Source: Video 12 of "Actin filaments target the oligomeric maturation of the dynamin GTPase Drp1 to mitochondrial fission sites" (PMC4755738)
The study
The authors use live-cell microscopy of cultured human U2OS (osteosarcoma) cells, plus purified proteins, to study how the dynamin-family GTPase Drp1 assembles on mitochondria, and whether actin filaments have a part in mitochondrial division.

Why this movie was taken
To view actin, Drp1 and mitochondria together at high resolution before and after ionomycin, a calcium ionophore. The cells stably express GFP-Drp1, with endogenous Drp1 partly suppressed by shRNA, and transiently express mApple-F-tractin and mito-BFP. Colours are assigned: actin filaments (F-tractin) green, mitochondrial matrix (mito-BFP) red, Drp1 (GFP) blue. Three panels show the same field: left, actin and mitochondria; middle, Drp1 and mitochondria; right, all three. Airyscan imaging, a single z-plane in the dorsal region of the cell, one frame every 18 s. The clock is min:sec, from -06:36 to 05:06; the matching figure puts ionomycin (1 µM) at time 0, which we take to be the clock's zero. Scale bar 1 µm.

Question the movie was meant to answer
What do actin, Drp1 and the mitochondria each do before and after ionomycin, and where and when do any changes occur relative to one another?

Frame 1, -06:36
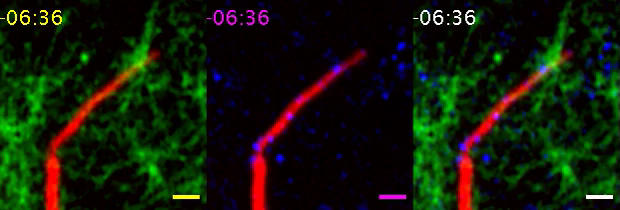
Mitochondria divide when Drp1, a dynamin-family GTPase that cycles between cytosol and outer membrane, assembles into oligomers around the tubule and uses GTP hydrolysis to constrict it. Many Drp1 assemblies never lead to division, so something must help some of them mature. Other work in U2OS cells points to actin filaments, partly made by the ER-bound formin INF2, and purified Drp1 binds actin directly. Ionomycin will raise cytosolic calcium, which is known to trigger a burst of actin polymerization; the test is whether actin, Drp1 and constriction then change at the same places, and in what order.

Now, more than six minutes before the drug, the cell is at baseline. One intact mitochondrion runs through the field, its mito-BFP matrix continuous but narrower and dimmer at a sharp bend, where several small Drp1 puncta cluster. Other puncta dot the thinner arm, and some lie off it, perhaps cytosolic oligomers or Drp1 on other organelles. Drp1 is therefore already assembled here without visible division. F-tractin labels a loose meshwork, probably largely dorsal cortex, with no coat following the mitochondrion; a filament bundle overlaps its far end near one punctum, which may be simple crossing. The bend is a candidate division site, nothing more yet.

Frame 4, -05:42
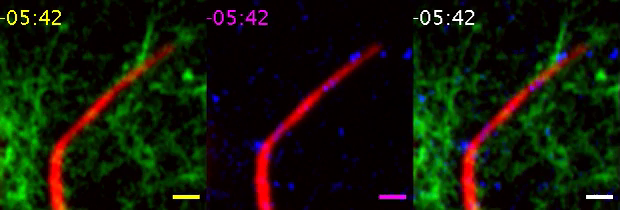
The mitochondrion bends and recovers without dividing. Its free end shortened and the arm buckled into an S, then within one 18 s interval it straightened and reached more than 1 µm farther out. Such rapid reversal suggests opposing forces, probably microtubule motors against drag or tethers, though in one z-plane some of the apparent length change could be tilt.

The narrowing at the bend has relaxed: the corner is now a smooth curve with continuous matrix, although the arm beyond stays thinner and dimmer. Drp1 persists at the outside of this curve while neighbouring puncta rearrange, so Drp1 was present there without driving scission. This weakens the bend as a committed division site; the earlier pinch may have been partly mechanical kinking.

Drp1 also remains near the far end, beside the crossing actin bundle, but the tubule is not visibly constricted there. The F-tractin meshwork remodels without accumulating along the mitochondrion, leaving a baseline of mobile membrane and mostly unproductive Drp1 assemblies.

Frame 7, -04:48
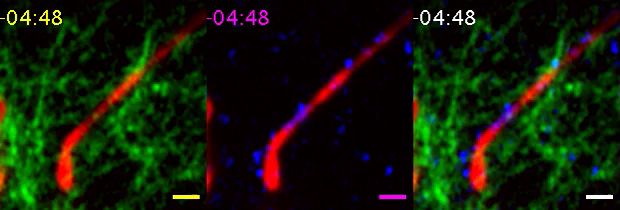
The mitochondrion is pulled outward faster than its rear follows, and it stretches without visibly dividing. It first buckled again at the bend as its tip drew back alongside the actin bundle, then straightened. In the last 18 s the tip advanced at least about 1.5 µm, out of the field, a Drp1 cluster partway along the arm moved a little under 1 µm, and the bend only about half a micrometre, so the membrane between them lengthened. Microtubule motors working against drag or tethers at the rear could do this. A rounded trailing end, outside the field until now, has come into view. The rear tubule probably slid in, though release by an unseen division outside the field, or tilt, is possible.

The matrix has become uneven: a bulbous rear, a thin, dim segment just past the bend, a fuller middle and another thin stretch beyond the bundle. mito-BFP stays continuous, so matrix has probably been displaced by tension. Drp1 had already clustered just past the bend before that segment thinned, making it a new candidate site, but tension and Drp1 constriction cannot be separated here. Apart from overlap at the crossing bundle, F-tractin shows no clear enrichment along the tubule.

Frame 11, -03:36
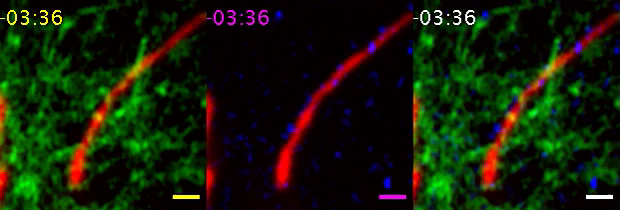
The candidate site past the bend fails: Drp1 builds up there, then mostly leaves without dividing the mitochondrion. When the tip recoiled into the field, the thinned segment largely refilled with matrix while Drp1 on it became brighter and spread into several clusters. This suggests that tension did much of the earlier thinning. Drp1 may still have bound a narrowed tubule more readily, but assembly alone did not complete constriction. The clusters lasted for about 40 s, until -03:54, and then most of their signal was lost within a single 18 s interval, leaving a few small puncta. Disassembly and exchange with cytosol could do this, although some Drp1 may have left the focal plane.

That loss came as the tip extended out of view again and the sharp bend opened into a smooth arc, with the rear end nearly stationary, as expected if a lateral tether released. Renewed pull on the tubule may have helped to shed Drp1, but the coincidence does not show it. Drp1 stayed near the crossing actin bundle while the tip moved in and out, then weakened there. F-tractin overlaps a few spots on the shifted tubule, but without clear build-up, so chance crossing remains likely.

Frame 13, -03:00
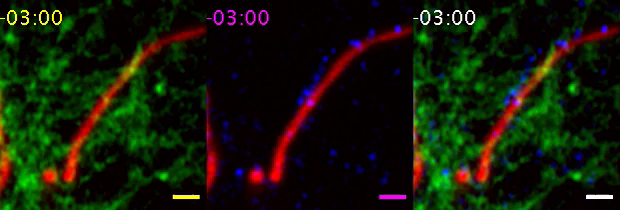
The mitochondrion goes through another recoil and stretch without visibly dividing. Its tip drew back and the tubule folded into a zigzag. Within the next 18 s it pulled straight and left the field again, while the rear end barely moved. An anchored rear with intermittent pulling, probably by microtubule motors, fits this. The stretched tubule is thinner and dimmer along most of its length, so tension probably spreads the matrix rather than pinching one site.

Drp1 puncta have regrouped partway along the tubule, but the matrix beneath them stays continuous. Several sit just to one side, possibly because the tubule moved between channel exposures. Drp1 also persists just past the actin bundle, so its earlier weakening was temporary. More of the straightened tubule now overlaps the bundle, which needs no new actin.

A small round mitochondrial profile carrying Drp1 appears beside the rear end. It is probably another mitochondrion entering focus, since no scission was seen and the rear has not clearly shortened.

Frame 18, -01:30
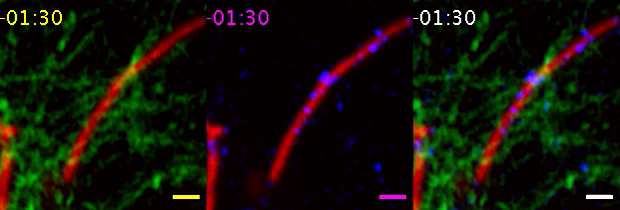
Drp1 now builds up at one fixed place, where the mitochondrion meets the crossing actin bundle, while the organelle is mechanically quiet. For 90 s the tubule stays extended, with its tip out of the field, its rear nearly still and its bend smoothing out. A Drp1 punctum beside the bundle at -02:42 holds its place and becomes a larger cluster by -01:48, probably by adding oligomers or merging smaller assemblies. More puncta line the tubule on both sides.

The bundle was there first and F-tractin does not clearly rise, so this is no actin burst. The bundle could help retain Drp1, since purified Drp1 binds actin, but one crossing proves little. The matrix beneath stays continuous without a local pinch, so even this assembly remains unproductive.

Puncta now sit on the steadier tubule, supporting motion between exposures as the cause of the earlier offset. The round profile keeps its Drp1 and then blurs away, as expected of a separate mitochondrion leaving focus. A neighbouring mitochondrion brings a short, Drp1-associated arm into view.

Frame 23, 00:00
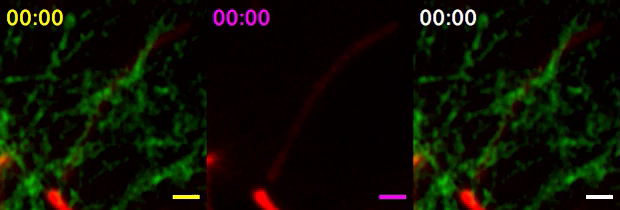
Through the last baseline minute the mitochondrion stays undivided, and the Drp1 cluster persists where the organelle crosses the actin bundle. The tip slips back into view while the rear barely moves. Cluster and crossing shift together roughly half a micrometre toward the tip while the surrounding filaments stay in place. Drp1 therefore follows the crossing, as expected if the bundle helps to retain it, though sliding or local stretch of the tubule could also carry it along. The cluster elongates and regroups over an unbroken matrix of nearly even brightness, still without scission.

At 00:00, when ionomycin is added, all Drp1 signal vanishes at once, including puncta off the mitochondrion, and the tubule dims evenly while a neighbouring mitochondrion appears brightly by its rear. F-tractin, however, keeps almost the same filament pattern as 18 s earlier. Actin was probably recorded before a focus or acquisition disturbance reached the other two channels, so their loss is not Drp1 disassembly or division. Within that otherwise unchanged meshwork F-tractin is about a third brighter beside the tubule. This could be the first sign of an actin response, but one frame, taken while the other signals fail, cannot establish it.

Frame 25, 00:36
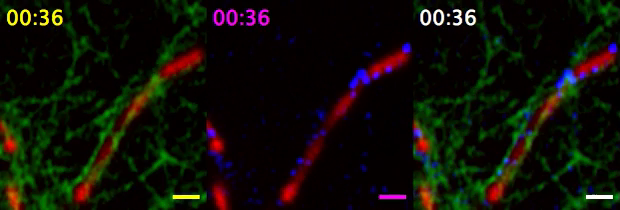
Actin filaments now run alongside the mitochondrion, the first such arrangement in this movie, and the matrix narrows at several places at about the same time. By 00:18 F-tractin forms strands flanking the tubule from its rear to the bundle crossing. Every channel is dim in that frame and the whole field has jumped by about 0.7 µm, so the sparse meshwork around the strands need not mean lost cortical actin, although calcium does trigger that together with INF2-driven polymerization at the ER in other cells [PMC5140269]. By 00:36 signal has largely recovered, part of the former meshwork is recognizable again, and the strands remain. New polymerization, perhaps through INF2, is therefore likely, but a changed focal plane could still contribute.

The matrix was nearly even before the drug. By 00:18 it is already thinner at the crossing and midway along the rear arm, and by 00:36 a third thin site lies nearer the rear. Matrix signal at these necks is roughly a third to a half of that in the swellings beside them. Drp1 is faint at 00:18, then forms a bright cluster at its old site on the crossing by 00:36. Actin strands and matrix narrowing show before strong Drp1, but Drp1 detection was still recovering, so the order is not resolved. Calcium entry into the matrix may itself constrict the inner compartment, as in neurons [PMC5472732].

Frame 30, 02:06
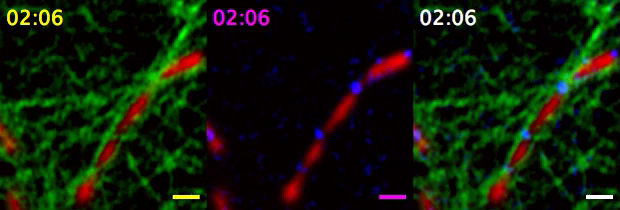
The mitochondrion is constricted further into a chain of matrix segments, with actin and Drp1 converging at the necks between them. F-tractin along the flanks roughly doubles between 00:36 and 02:06 and strengthens on the bundle too. Mitochondrial focus stays fairly steady, so calcium-triggered polymerization now explains this better than a focus shift. The actin also extends past the crossing along the tip. The tubule hardly moves. In other cells mitochondria freeze while the calcium-triggered actin mesh lasts [PMC5140269], though this one had already been quiet before the drug.

At the crossing, F-tractin concentrates up to 01:30. Drp1, spread over several clusters until 01:12, condenses into one compact punctum by 01:30 without a clear gain in total signal, so oligomers probably merge or mature in place. The matrix does not separate there: a thin thread, with about a quarter of the neighbouring signal, still runs through the crossing at 02:06. Along the arm, Drp1 also gathers at two necks, one midway and one nearer the rear, and both narrow to a similar degree.

Actin may be helping Drp1 mature, but calcium-driven inner-membrane constriction could contribute, since it can occur independently of the outer membrane [PMC5472732]. Three sites are now comparably narrowed, and none has visibly divided.

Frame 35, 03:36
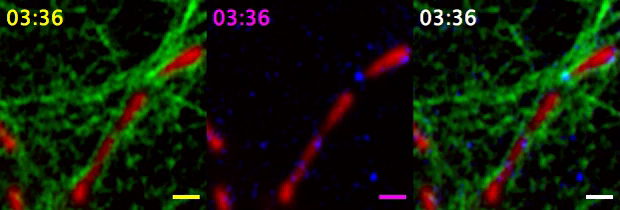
The mitochondrion probably divides at the actin crossing. The thin matrix thread there, still present at 02:42, weakens at 03:00, is almost gone at 03:18, and by 03:36 is replaced by a gap of about 0.9 µm. The compact Drp1 punctum holds its place on the bundle and becomes somewhat larger until 03:18. In the next 18 s the arm's end pulls back, blunt and bare of Drp1, while the punctum loses about 40% of its signal and shifts about 0.3 µm, staying with the tip-side fragment, still overlapping F-tractin. A matrix thread failing just as its Drp1 collar shrinks onto one daughter fits scission between 03:18 and 03:36. The fragments barely move apart, however, so a thin outer-membrane bridge, or sliding Drp1, remains possible.

The two necks along the rear arm behave differently. The one nearer the rear refills to more than half of the neighbouring matrix signal. The mid-arm neck stays thin, at about a third, but connected, while its Drp1, swollen at 02:24 and compact through 03:18, breaks into smaller puncta by 03:36. Actin plus clustered Drp1 therefore did not suffice to divide either. F-tractin along the flanks and bundle is only slightly lower than at its peak, so the calcium-triggered actin largely persists.

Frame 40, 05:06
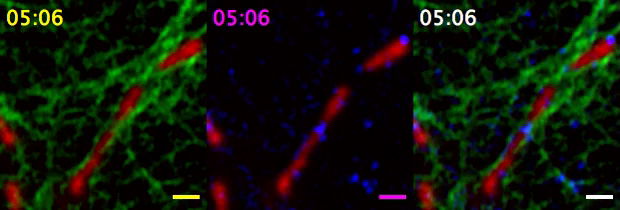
The two mitochondrial fragments stay apart at the actin crossing. Their matrix gap stays near 0.9 to 1 µm for 90 s, which supports division without proving it, because a thin outer-membrane bridge would be invisible to mito-BFP. Drp1 persists on the tip-side fragment's end until 04:48 and is nearly gone at 05:06. Drp1 also remains on the new ends for at least 15 s after an unstimulated division filmed in the same study, so this residue fits slow post-scission turnover, though a collar on a remaining bridge is possible.

Drp1 reassembles along the rear arm: small puncta consolidate at the mid-arm neck by 04:30, two bright foci flank a thin stretch at 04:48, and a larger cluster remains at the neck at 05:06. The neck stays thin, with somewhat over a third of the neighbouring matrix signal, while the one nearer the rear has refilled almost completely. Flanking F-tractin overlaps the cluster, but the matrix stays continuous, so this assembly has not divided the arm. F-tractin at the crossing weakens over the interval, whereas the flanking strands hold until 04:48. Only at 05:06 does F-tractin fade everywhere, so a declining actin burst cannot be told from bleaching or a focus change.

Drp1 also multiplies away from visible matrix, lying along an actin strand at 05:06, possibly through direct binding or on another organelle.

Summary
Drp1 oligomers assemble on mitochondria and constrict them, but many assemblies never lead to division. From -06:36 to -00:18 the mitochondrion bent, stretched and recoiled, probably under microtubule motors, while Drp1 puncta gathered and dispersed over continuous matrix. A cluster formed by -01:48 where the tubule crossed a pre-existing actin bundle; it too was unproductive. A disturbance at 00:00 hid Drp1 and dimmed the matrix while leaving the actin pattern almost unchanged, apart from a slight rise beside the tubule. By 00:18 F-tractin strands flanked the tubule and the matrix was already thinning at the crossing and mid-arm. Flanking F-tractin rose until about 01:48, as expected of calcium-triggered polymerization [PMC5140269], and three necks formed, each with Drp1. At the crossing, scattered Drp1 condensed into one punctum by 01:30, yet a thin matrix thread persisted until about 03:00. Between 03:18 and 03:36 the last of it was lost, the arm's end pulled back, and the Drp1 punctum shrank and stayed with the tip-side fragment, suggesting scission. The gap persisted to 05:06. Of the other two necks, the one nearer the rear refilled; the mid-arm one stayed thin but connected, lost its Drp1 punctum and regained a cluster.

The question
Partly. Before ionomycin, Drp1 was present without constriction leading to division, and actin overlapped the mitochondrion mainly at one bundle (-06:36, -03:36, -01:30). Afterwards, actin gathered along the mitochondrion (00:18 to 01:48), the matrix narrowed at several sites (from 00:18), and actin, condensed Drp1 and narrowing met at the crossing (01:30 to 03:18), where division probably followed (03:18 to 03:36; gap still present at 05:06). Place is therefore clear, and one later order is too: at the crossing, Drp1 condensed nearly two minutes before the matrix parted. The opening order is not: actin strands and matrix narrowing preceded strong Drp1, but Drp1 was already at the crossing, and its detection was recovering just then. With one mitochondrion, one plane and only a matrix marker, neither causation nor complete scission is shown.

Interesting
1. The probable division site was where Drp1 had clustered beside an actin bundle before the drug. Existing crossings may retain Drp1 and bias later division. Low to moderate confidence: one site. Test: map crossings before ionomycin across many cells, compare division sites with randomized positions, and repeat with Drp1 that cannot bind actin.

2. Three necks narrowed comparably with actin and Drp1, but only the one at the bundle parted. The neck nearer the rear refilled from about 0.3 to 0.9 of the neighbouring matrix signal by 03:54; the mid-arm neck stayed near a third. Matrix constriction can be reversible and calcium-driven in neurons, independently of the outer membrane [PMC5472732]. Reversal at the rear neck is fairly certain; mechanism is not. Test: add an outer-membrane marker and matrix calcium sensor, and block the calcium uniporter or deplete Drp1.

3. At 05:06 Drp1 puncta lie along an actin strand away from visible matrix. Drp1 may oligomerize on actin, or sit on peroxisomes, ER or out-of-focus mitochondria. Low confidence. Test: take z-stacks with organelle markers, and depolymerize actin with latrunculin.

